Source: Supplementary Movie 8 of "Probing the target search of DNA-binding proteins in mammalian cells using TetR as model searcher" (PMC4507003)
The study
The authors use the bacterial repressor TetR, which has no specific binding sites in the human genome, to study how a DNA-binding protein searches the nucleus of living human osteosarcoma (U2OS) cells carrying tetO sites inserted at a single genomic locus.

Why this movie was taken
It belongs to the induction experiments. Cells express RevTetR-GFP (grey scale), a TetR point mutant whose DNA binding responds to doxycycline (Dox) in the opposite sense to TetR's; the signal shows where the protein is. Segments follow one another: panel A is labelled U2OS 2-6-3 (200 inserts, each with 96 tetO sites); panel C, at the end, is labelled U2OS 4A (30 inserts of 7 tetO sites), with two fields side by side and the label "Dox induction". Any segment between them is not known here. In these experiments, stacks of usually five planes 1 µm apart were taken every 5 or 10 s; Dox was typically 2.5 µg/ml. The time per movie frame and the scale bar length are not stated.

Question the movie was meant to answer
Does the distribution of RevTetR-GFP change after Dox is added, and if so where, how fast, and how do the two cell lines compare?

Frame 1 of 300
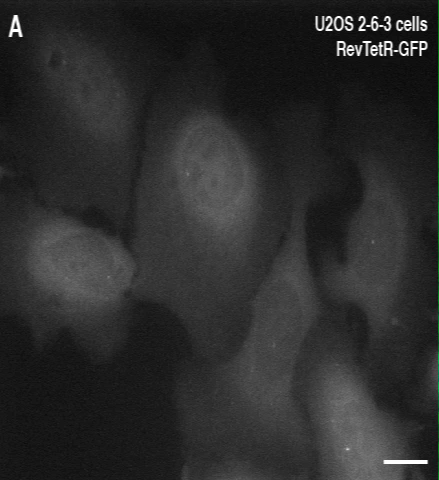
These are human osteosarcoma cells making RevTetR-GFP, a bacterial repressor mutant that works as a dimer and, from other work, grips tetO DNA tightly only when Dox is bound. Each nucleus carries one engineered locus with 200 inserts of 96 tetO sites, about 19,200 sites packed into a small volume of chromatin. The rest of the human genome offers no specific sites, so a free molecule should diffuse and touch DNA only briefly. Dox must enter the cell and switch the repressor's shape; the experiment asks whether the protein then gathers at the array, and how fast.

No Dox label is shown, so this is probably the uninduced state. The protein is dispersed: RevTetR-GFP fills cytoplasm and nucleus at similar levels, leaving nuclei only faintly outlined, as expected if most molecules are unbound and not strongly concentrated by nuclear import. Expression differs between cells, so the pool available for binding will differ too.

Several nuclei already contain a tiny, weak dot. This may be the array holding a little RevTetR through residual Dox-independent affinity, although small aggregates are possible. Growth of these same dots after Dox would support the array reading.

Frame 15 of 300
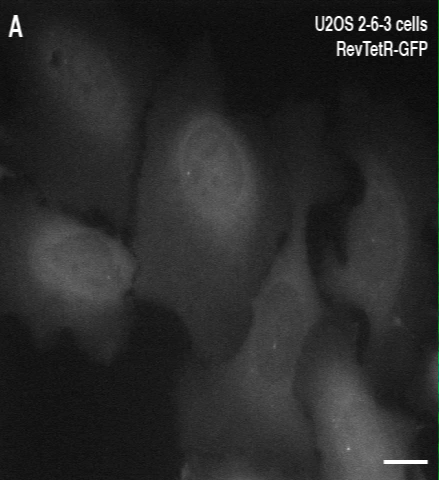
RevTetR-GFP stays dispersed over this interval. Nucleus and cytoplasm keep similar levels in every cell and no new focus appears, so the switch to tight tetO binding has not visibly happened. This stretch serves as a baseline for judging the response to Dox.

The faint dots do tell us something. In several nuclei, one dot keeps nearly the same place relative to the nuclear outline, as expected for a locus anchored in chromatin, which usually moves only locally. A freely diffusing aggregate would probably have wandered, so persistence modestly favours the array holding a little RevTetR without Dox, though a trapped aggregate remains possible. The dots show no shared trend: the one in the right-hand cell is weaker now, while the one in the elongated central cell looks slightly stretched. Small shifts of the locus through the focal planes could explain both, so neither shows a real gain or loss of binding.

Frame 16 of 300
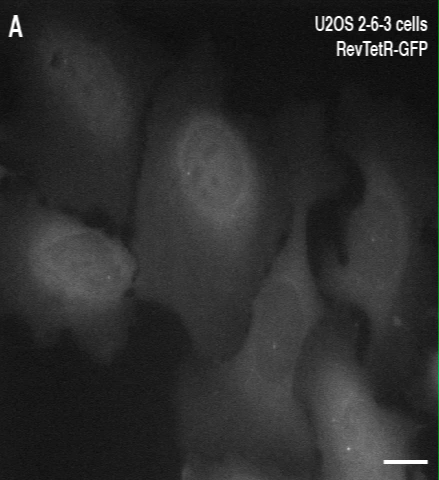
RevTetR-GFP has not visibly redistributed over this single frame step. The protein remains spread through nucleus and cytoplasm, and no nuclear dot grows at the expense of the surrounding pool, so there is still no sign of a switch to tight tetO binding.

The existing dots stay put within their nuclei, again consistent with a chromatin-anchored array. In the elongated central cell the dot, which looked stretched one frame ago, is compact again, and the weak dot in the right-hand cell is slightly clearer. Such quick reversals fit the locus jiggling within its chromatin surroundings or shifting relative to the focal planes during acquisition, rather than RevTetR loading onto or leaving the array. They also set a yardstick: a Dox response should be a sustained gain, shared by many nuclei, that exceeds this flicker.

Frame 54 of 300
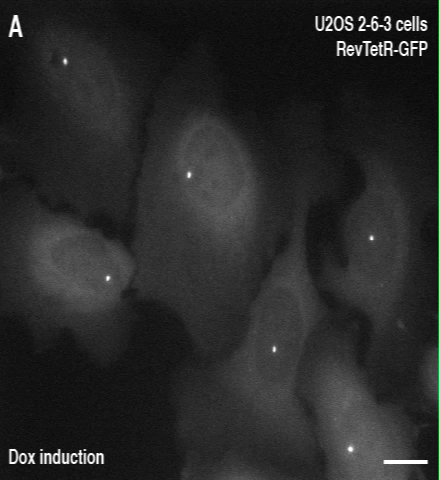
Dox has switched RevTetR-GFP into its tight-binding form, and the repressor is loading onto the tetO array. All six clearly visible cells now carry one intense nuclear focus, growing from the faint dot already there. This identifies those dots as the array holding some protein without Dox. A second faint speck in the brightest cell has not grown, so it is probably an aggregate.

Loading is barely visible when the Dox label first shows, then climbs steeply in all the cells at similar times. The short lag probably reflects Dox crossing the membrane and reaching the repressor.

The nucleoplasm has dimmed relative to the cytoplasm, most clearly in the left-hand and elongated central cells. Bleaching alone should not favour the nucleus, so the array is probably draining the free nuclear pool faster than cytoplasmic protein refills it. That fits slow pore passage by a dimer of roughly 100 kDa. Near-saturated foci could hide whether loading is levelling off.

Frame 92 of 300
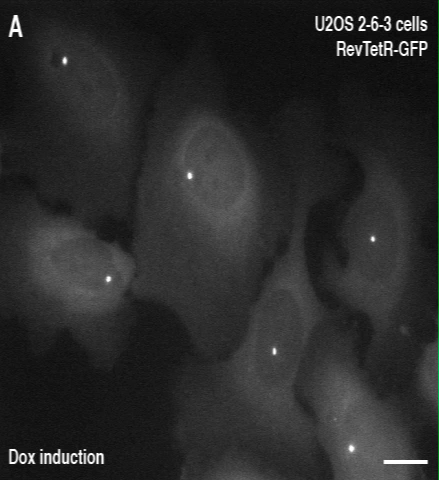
RevTetR-GFP keeps loading quickly at first and then moves into a slow phase. The displayed signal at the six arrays still gains roughly a quarter to almost a half over this stretch, most of it by about frame 70, and nothing afterwards matches the earlier steep rise. The arrays do not slow in step: the middle cell's is nearly level from about frame 70, while those in the upper left and elongated central cells go on gaining. No new nuclear focus forms and none fades, so any molecules leaving are being replaced. Bound protein may still be exchanging with the free pool, which a steady focus cannot reveal.

The slowdown could mean that binding and release are nearing balance, or that the supply of free repressor has become limiting. With about 19,200 sites per array, supply is a plausible limit: the elongated central nucleus remains dimmer than the cytoplasm beside it, as expected if import has not refilled it. A small focus shift could also sharpen its edge, and near-saturated foci conceal part of the further loading.

The second speck in the brightest cell still has not grown, which keeps it a probable aggregate rather than a tetO site.

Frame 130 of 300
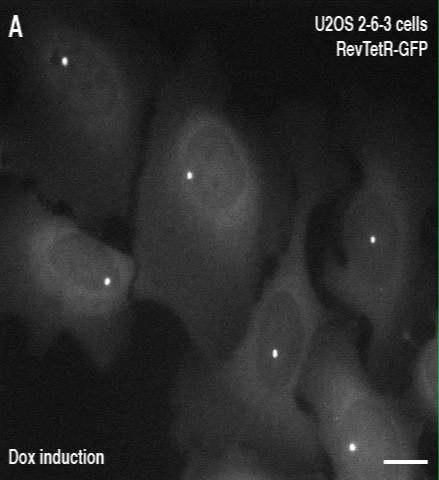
RevTetR-GFP is still accumulating on the tetO arrays, but only slowly. Most of the six foci look slightly larger, most clearly in the elongated central cell, where the gain is gradual and does not reverse as the earlier flicker did. Continued growth argues against a completed balance between binding and release. Near-saturated foci leave the amount uncertain, since a small gain or a slight focus shift can also widen them.

The nuclear pool is not visibly refilling. The elongated central nucleus stays dimmer than its cytoplasm with a crisp edge, and the left-hand nucleus is now more clearly outlined. A growing array inside a depleted nucleus favours limited supply: each repressor dimer arriving from the cytoplasm is probably captured by open sites about as fast as it enters. Better focus could contribute to the sharper edges.

In the brightest cell, the second speck is fainter and appears to lie at or just outside the nuclear border, which further weakens any reading of it as a tetO locus.

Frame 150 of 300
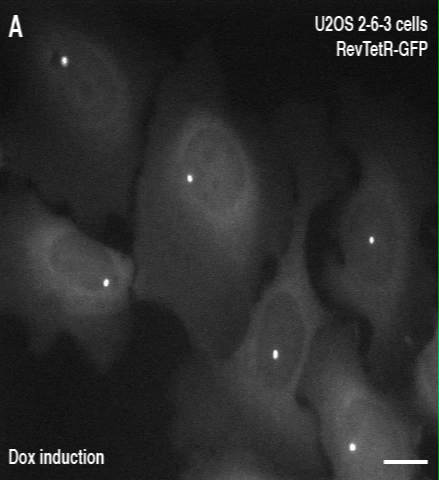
RevTetR-GFP has nearly levelled off on most tetO arrays, but not on all. In the middle, left-hand, right-hand and brightest cells, the foci vary by only a few per cent, while the array in the elongated central cell still gains about 15% in displayed signal and the one in the upper left cell rises slightly. Because the cells share the same Dox, these different end points suggest that each cell's own supply of repressor, or the accessibility of its array, sets when loading stops. Near-saturated foci could still be hiding further loading.

The nuclear pool has not recovered: the elongated central nucleus remains dimmer than the cytoplasm beside it. It was already very slightly dimmer before Dox, so weak entry or exclusion from chromatin explains part of the contrast, but not its increase. If that increase reflects capture by the array, slow entry through the pores may still be feeding open sites, which fits the continued gain in this cell. A Dox-induced change in import or export could also maintain it.

The foci in the middle and left-hand cells shift slightly along with their nuclei, as expected for RevTetR held on a chromosomal locus rather than in a freely drifting aggregate.

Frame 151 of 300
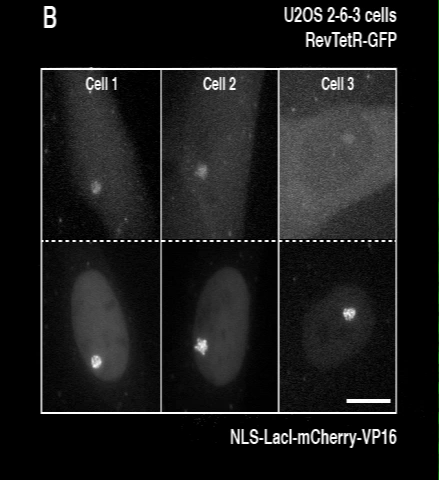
These are different 2-6-3 cells, so the drop in focus brightness is not RevTetR-GFP leaving the arrays. Each now also makes NLS-LacI-mCherry-VP16, which enters the nucleus and binds the lacO repeats built into the same locus, marking the array independently of RevTetR.

With no Dox label, the cells are probably uninduced. RevTetR-GFP is again dispersed through nucleus and cytoplasm, with weak enrichment exactly where LacI marks the array in all three cells. This supports reading the pre-Dox dots as residual tetO binding, although mCherry bleed-through could contribute. Cell 3 shows the least contrast, amid a higher diffuse RevTetR level.

The arrays look broad and lumpy rather than compact. In other work, VP16 recruits chromatin remodellers and transcription machinery and unfolds this locus, so it has probably opened here too. The comparison to come is whether RevTetR loads differently onto opened chromatin.

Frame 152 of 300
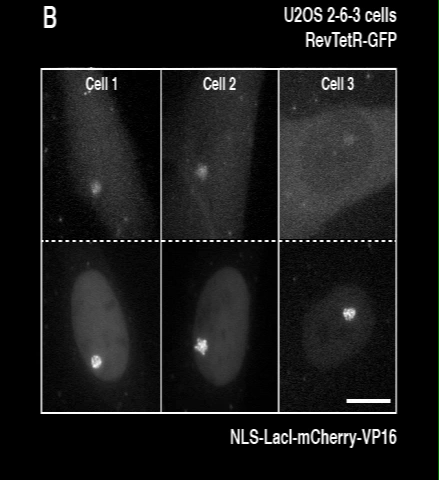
RevTetR-GFP has not begun loading onto the opened arrays. In all three cells, the weak enrichment at the LacI-marked locus is about as strong as one frame earlier, and no Dox label is shown, so the residual, probably Dox-independent binding is simply holding.

The visible difference is a drop in diffuse signal, large in cell 3 and smaller in cell 2, after which cell 3's nucleus stands out as slightly darker than its cytoplasm. The area outside these cells dims along with them, so much of the drop is background light rather than RevTetR leaving the cell, and some bleaching may add to it. Loading would drain the nucleus while brightening the array, as in the first set of cells, but here the array gains nothing. The nuclear contrast was probably present already and only veiled.

The LacI-mCherry-VP16 pattern is identical down to its lumps, so it is probably a still reference image. It tells us where the array lies, but not whether its chromatin is still unfolding as RevTetR is followed.

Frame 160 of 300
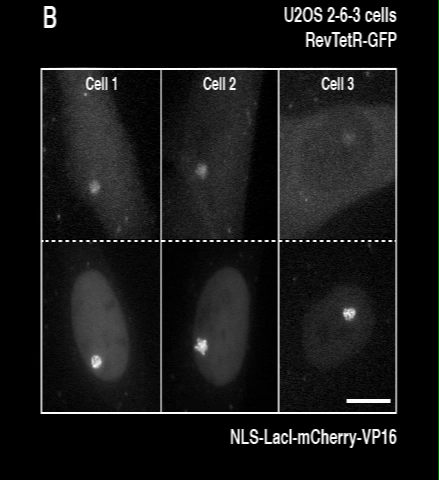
RevTetR-GFP remains in its weakly binding, uninduced state. No Dox label is shown, and the repressor keeps a modest enrichment at the LacI-marked locus in all three cells, with no sustained gain or loss beyond frame-to-frame flicker. This gives the opened arrays a stable baseline. If the enrichment is true binding, individual molecules may still be exchanging, with arrivals matching departures.

Cell 3's diffuse signal falls further over the first few frames and then steadies, in nucleus and cytoplasm together, as bleaching or falling background would do. Its nucleus stays at roughly three quarters of the cytoplasmic level throughout, so the contrast is a lasting feature of the cell. Its array gains nothing, so capture by tetO does not explain it. Limited nuclear entry or exclusion of protein from chromatin-filled volume is possible. A dim nucleus alone is therefore not proof of depletion; in the first cells, the argument rests on the dimming that followed Dox.

In cell 1, the RevTetR focus shifts slightly while the LacI pattern stays identical, supporting the view that the latter is a still reference.

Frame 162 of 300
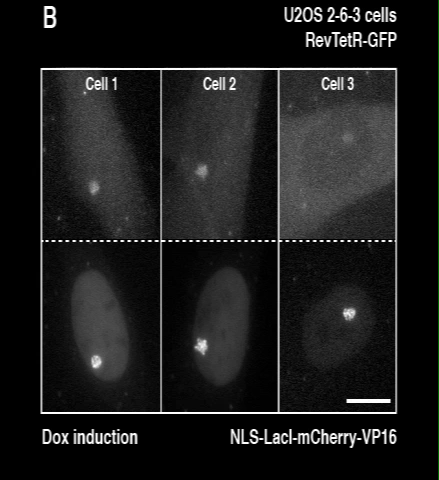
Dox has now been added, according to the label, but RevTetR-GFP has not yet visibly begun loading onto the opened arrays. In all three cells the enrichment at the LacI-marked locus remains close to baseline. Cell 2's array looks slightly stronger as the label first shows and then falls back, which is flicker rather than a sustained gain. A similar short lag preceded loading in the first cells. Dox probably still has to cross the membrane and bind enough repressor dimers before tight tetO binding can show, so even an accessible array would have to wait for that switch.

Diffuse signal jumps in all three cells just as the label appears, most strikingly in cell 3, and the areas outside the cells brighten at the same moment. A change in background or imaging around the Dox addition is therefore likelier than new protein or rapid nuclear import. Cell 3's nucleus stands out less mainly because the added background veils it; it still holds less RevTetR than the cytoplasm, so the contrast has not been shown to disappear.

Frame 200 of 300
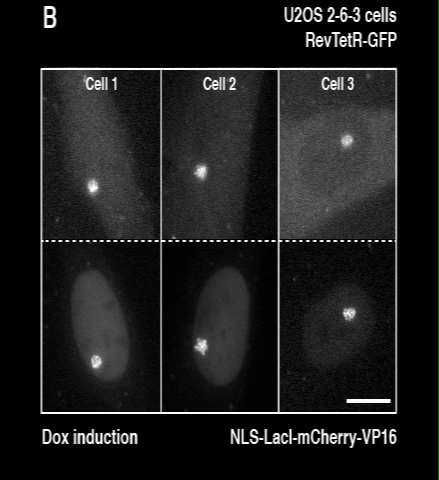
Dox has switched RevTetR-GFP to tight tetO binding, and the repressor has loaded onto the opened arrays in all three cells. The gain starts about two or three frames after the label first shows, is half complete four to seven frames after it, and then nears a plateau at roughly twice the baseline in cells 1 and 2. Each array also dims briefly and recovers, cell 1 during loading and cells 3 and 2 on the plateau. The three dips fall at different times, and in cell 3 the nuclear outline blurs too, so focus shifts are likelier than mass release.

Cell 3 changes most, about fourfold, from a barely visible patch to a clear focus at the LacI-marked locus. In all three cells the RevTetR focus is nearly as broad as the LacI patch, so RevTetR probably reaches sites throughout the unfolded chromatin rather than only at its rim. Bleed-through from a steady mCherry signal would not produce this rise.

Cell 3's nucleus remains darker than its cytoplasm by about as much as before Dox, so it gives little evidence for depletion.

Loading then slowing resembles the first cells, but takes fewer movie frames: there, half the displayed gain took more than 20. Open chromatin could speed binding, but frame intervals, Dox dose or delivery may differ, so it is only a possibility.

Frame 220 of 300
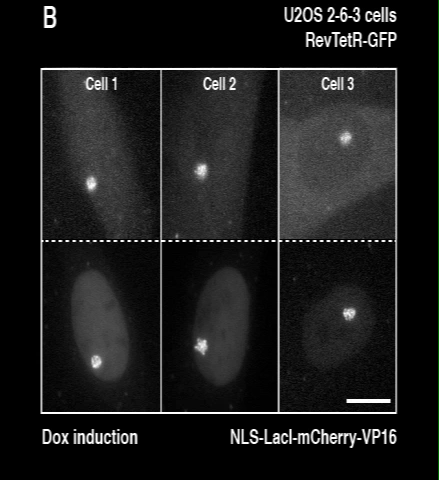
RevTetR-GFP holds its plateau on the opened tetO arrays: all three foci persist, and their brightness varies no more than the flicker between neighbouring frames. Any dimers leaving are being replaced, although this cannot show how quickly individual molecules exchange.

The foci also stay broad and somewhat lumpy, most clearly in cells 1 and 2, so loading many repressor dimers has not visibly compacted the chromatin. VP16 probably still keeps the locus open, but the unchanging LacI reference cannot confirm this.

Cell 1's array shifts slightly along with the cell's edge, which fits movement of the whole cell or the stage rather than the locus travelling through the nucleus. Cell 3's array also shifts a little.

Cell 3's nucleus remains darker than its cytoplasm, yet cells 1 and 2 show no clear nuclear outline in RevTetR despite bright foci. Strong depletion of the free nuclear pool is therefore not evident in those two, though out-of-focus cytoplasm could mask it. Limited supply, which I favoured for the first cells, may not explain this plateau.

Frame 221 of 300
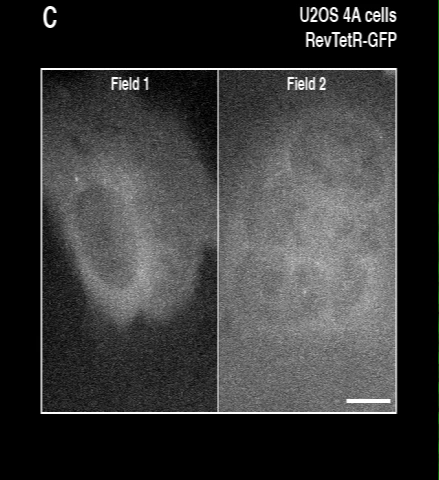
These are different cells from another line, so the loss of bright foci is not RevTetR-GFP leaving the arrays. U2OS 4A cells carry about 210 tetO sites (30 inserts of 7) against about 19,200 in 2-6-3, roughly 90-fold fewer. A full array could therefore hold far less repressor and should barely drain the nuclear pool.

No Dox label is shown, and RevTetR-GFP is dispersed without an obvious nuclear focus, as expected for weak binding to so few sites. In field 1, a speck lies just outside the nuclear edge, so it is probably an aggregate. A faint speck in field 2, apparently within one dim nucleus, could be the array, but noise or an aggregate is possible; growth after Dox would be the test.

Field 1's nucleus is clearly darker than its perinuclear cytoplasm before any visible loading. Slow entry without an import signal, or exclusion by chromatin, could explain this, again showing that a dim nucleus alone does not demonstrate capture by tetO.

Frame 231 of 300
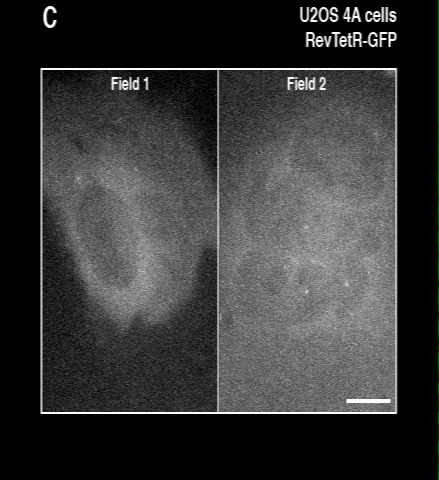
RevTetR-GFP remains mostly dispersed, and with no Dox label shown this still reads as the uninduced state. In field 2, however, the speck seen at the start keeps its place, a second one emerges nearby, faint at first and then clear though it flickers, and a fainter third lies above them. Their fixed positions would suit chromatin-anchored tetO sites holding a little repressor through residual affinity. All three become somewhat clearer before any Dox label, so a drift in focus is probably revealing them, and their appearance does not show new loading. Small aggregates remain possible.

Taken together, the frames of this stretch outline several closely packed nuclei in field 2, each darker than the cytoplasm around it and holding still darker nucleoli that exclude RevTetR. The first two specks lie in separate neighbouring nuclei, as expected if each cell carries one array; the third probably lies in another nucleus whose border is hard to follow. The large uppermost nucleus shows no clear focus, so its array may be out of focus or too weakly filled to see.

In field 1, the nucleus stays darker than its cytoplasm without an obvious focus, and the speck remains outside it, still favouring an aggregate.

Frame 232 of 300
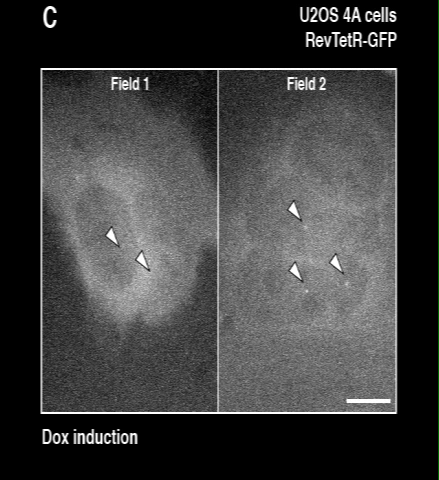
RevTetR-GFP has not visibly begun loading in the 4A cells, although the label says Dox is now present. The same short lag preceded loading in 2-6-3, where Dox probably had to enter and switch the repressor first.

In field 2, the arrowheads mark the three specks that were already discernible before the label. None is clearly brighter now, so they predate the response. The marking suggests the authors read them as tetO sites holding a little repressor, but only sustained growth would show this.

In field 1, neither marked place holds a clear focus yet. One lies within the dark nucleus, near its edge; the other lies beside it, at the edge of a second, less contrasted nucleus that is faintly outlined in the frames before Dox. They could therefore be one locus in each of two cells. The unmarked speck outside the dark nucleus looks weaker in this frame, probably because fine detail softens and the area outside the cell brightens at the same moment. The nucleus's weaker contrast is therefore not evidence of RevTetR import.

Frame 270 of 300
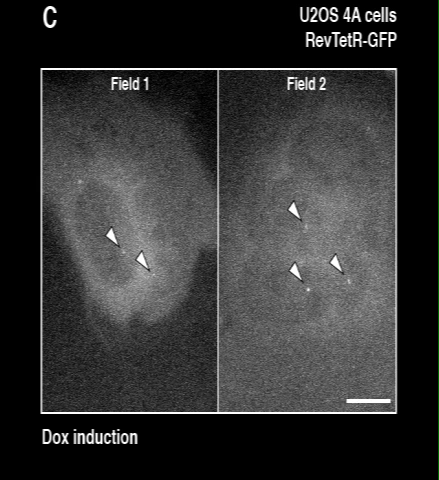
RevTetR-GFP is now loading onto the small 4A arrays, modestly and gradually. Field 1 gives the clearer evidence: both marked places, which held no focus when Dox arrived, gain faint specks that rise out of the noise from about frame 250 and then stay put. One lies just inside the edge of the dark nucleus, the other at the edge of the neighbouring nucleus, which suits one array per cell. In field 2, the lower-left speck ends nearly half brighter than at the start of Dox; the other two gain only about 10 to 20%, close to flicker. Diffuse signal in field 2 falls meanwhile, so new protein or general brightening is not the cause, but focus drift could contribute.

Weak foci fit the site number: about 210 tetO sites saturate with few dimers. Later visibility need not mean slower binding, because a small array takes longer to rise above the diffuse pool. Field 1's dark nucleus keeps about the same contrast with its cytoplasm, so no new depletion is evident.

Field 1's unmarked speck flickers and wanders outside the nucleus while the marked pair holds nearly still. This suits an aggregate or small cytoplasmic body rather than a chromosomal locus.

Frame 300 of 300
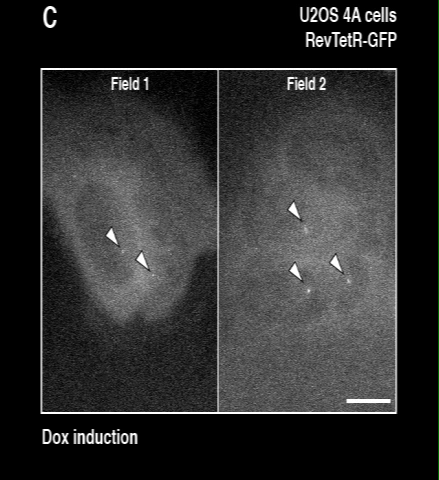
RevTetR-GFP is held on the small 4A arrays and is still accumulating slightly. In field 1, both marked specks brighten a little further and then hold, at nearly fixed positions in their two nuclei; single-frame dips are flicker rather than release. In field 2 all three foci remain. The lower-left and right-hand ones gain again, while the upper one changes little. Neither diffuse signal nor the unmarked speck in field 1 shows such a gain; that speck keeps flickering and wandering. The foci therefore probably reflect tight, Dox-dependent tetO binding. Part of field 2's gain could still be focus, since its specks were becoming clearer before Dox.

Across the movie, Dox redirects the same dispersed repressor to its sites in both lines, but 2-6-3 arrays become intense, whereas 4A foci stay faint and no new nuclear depletion is evident. Site number probably sets much of that difference. Relative binding speeds cannot be judged between the lines, because frame intervals are unknown and weak foci are harder to detect early.

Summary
RevTetR-GFP is a dimeric repressor that Dox switches into a tight tetO-binding form. Without Dox, the protein is dispersed through nucleus and cytoplasm, with weak dots at the arrays, probably residual binding. In 2-6-3 cells (frames 1–150), Dox is labelled from frame 25; after a lag of about ten frames, all six clearly visible nuclei build one intense focus (frame 54). Loading continues quickly to about frame 70 and then slows (frames 92–130). By frame 150 most arrays have nearly levelled off, but the one in the elongated central cell is still gaining. The nuclei dim modestly, by roughly a tenth relative to nearby cytoplasm, as expected if the array drains a slowly refilled nuclear pool.

In other 2-6-3 cells (frames 151–220), LacI-mCherry-VP16 marks the same locus, which looks broad and probably opened. Dox is labelled from frame 161. RevTetR there rises two- to fourfold, half of it within seven frames, and then holds, apart from brief dips that are probably focus shifts.

In 4A cells (frames 221–300), Dox is labelled from frame 232. Two foci appear where none was visible and three existing ones brighten by about a half, gradually, consistent with about 210 tetO sites rather than 19,200.

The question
The distribution does change after Dox. In 2-6-3 cells the answer is clear: RevTetR-GFP moves from a dispersed pool to one nuclear focus per cell (frames 1, 16, 54, 92), and LacI shows that the focus is the engineered locus (frames 160, 200). In 4A cells the change is small but sustained at all five marked places, while diffuse signal and an unmarked speck do not rise (frames 232, 270, 300). Each marked focus seems to lie in its own nucleus. Field 1 is the stronger evidence, because the three field 2 specks were present, and becoming clearer, before Dox. Most loading in 2-6-3 follows a short lag and then slows. Because the time per frame is unknown, no rate can be given or compared between lines. Site number probably explains most of the brightness difference, but near-saturated 2-6-3 foci and different display contrast prevent measurement.

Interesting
First, the 2-6-3 nuclei dim relative to nearby cytoplasm as arrays load (frames 25–92). The array may act as a sink that outpaces nuclear import. I am moderately confident: the change is modest, and focus or Dox-altered transport could contribute. A dark nucleus alone proves nothing, since one 4A nucleus and cell 3 of the LacI group were already dark before Dox. Adding an NLS, or repeating with a non-binding mutant, would test it.

Second, in movie frames the VP16-opened arrays load sooner: half the displayed gain takes about four to seven frames after the Dox label, against 21 to 31 in the first 2-6-3 cells (frames 25–60, 161–170). Open chromatin may expose sites faster; it is known to unfold at this locus under a VP16 activator (PMC2858074). If every movie frame were one stack taken 5 or 10 s apart, interval alone would not close the gap. Confidence is low to moderate, because frame interval, Dox dose and delivery, and expression may differ. Matched imaging of both cell types in one dish, with LacI lacking VP16 as control, would test it.

Third, arrays hold some RevTetR before Dox (frames 1, 160), so the off state is probably leaky; a related reverse activator is also leaky in these cells (PMC2858074). I am fairly confident, given LacI colocalisation, but a LacI-only control for bleed-through is needed.

Fourth, RevTetR fills nearly the whole LacI-marked patch without visibly compacting it (frames 200–220). Dense repressor binding may be compatible with open chromatin. Confidence is low to moderate, because the LacI image is probably a still. Simultaneous two-channel imaging with array-volume measurements would test it.

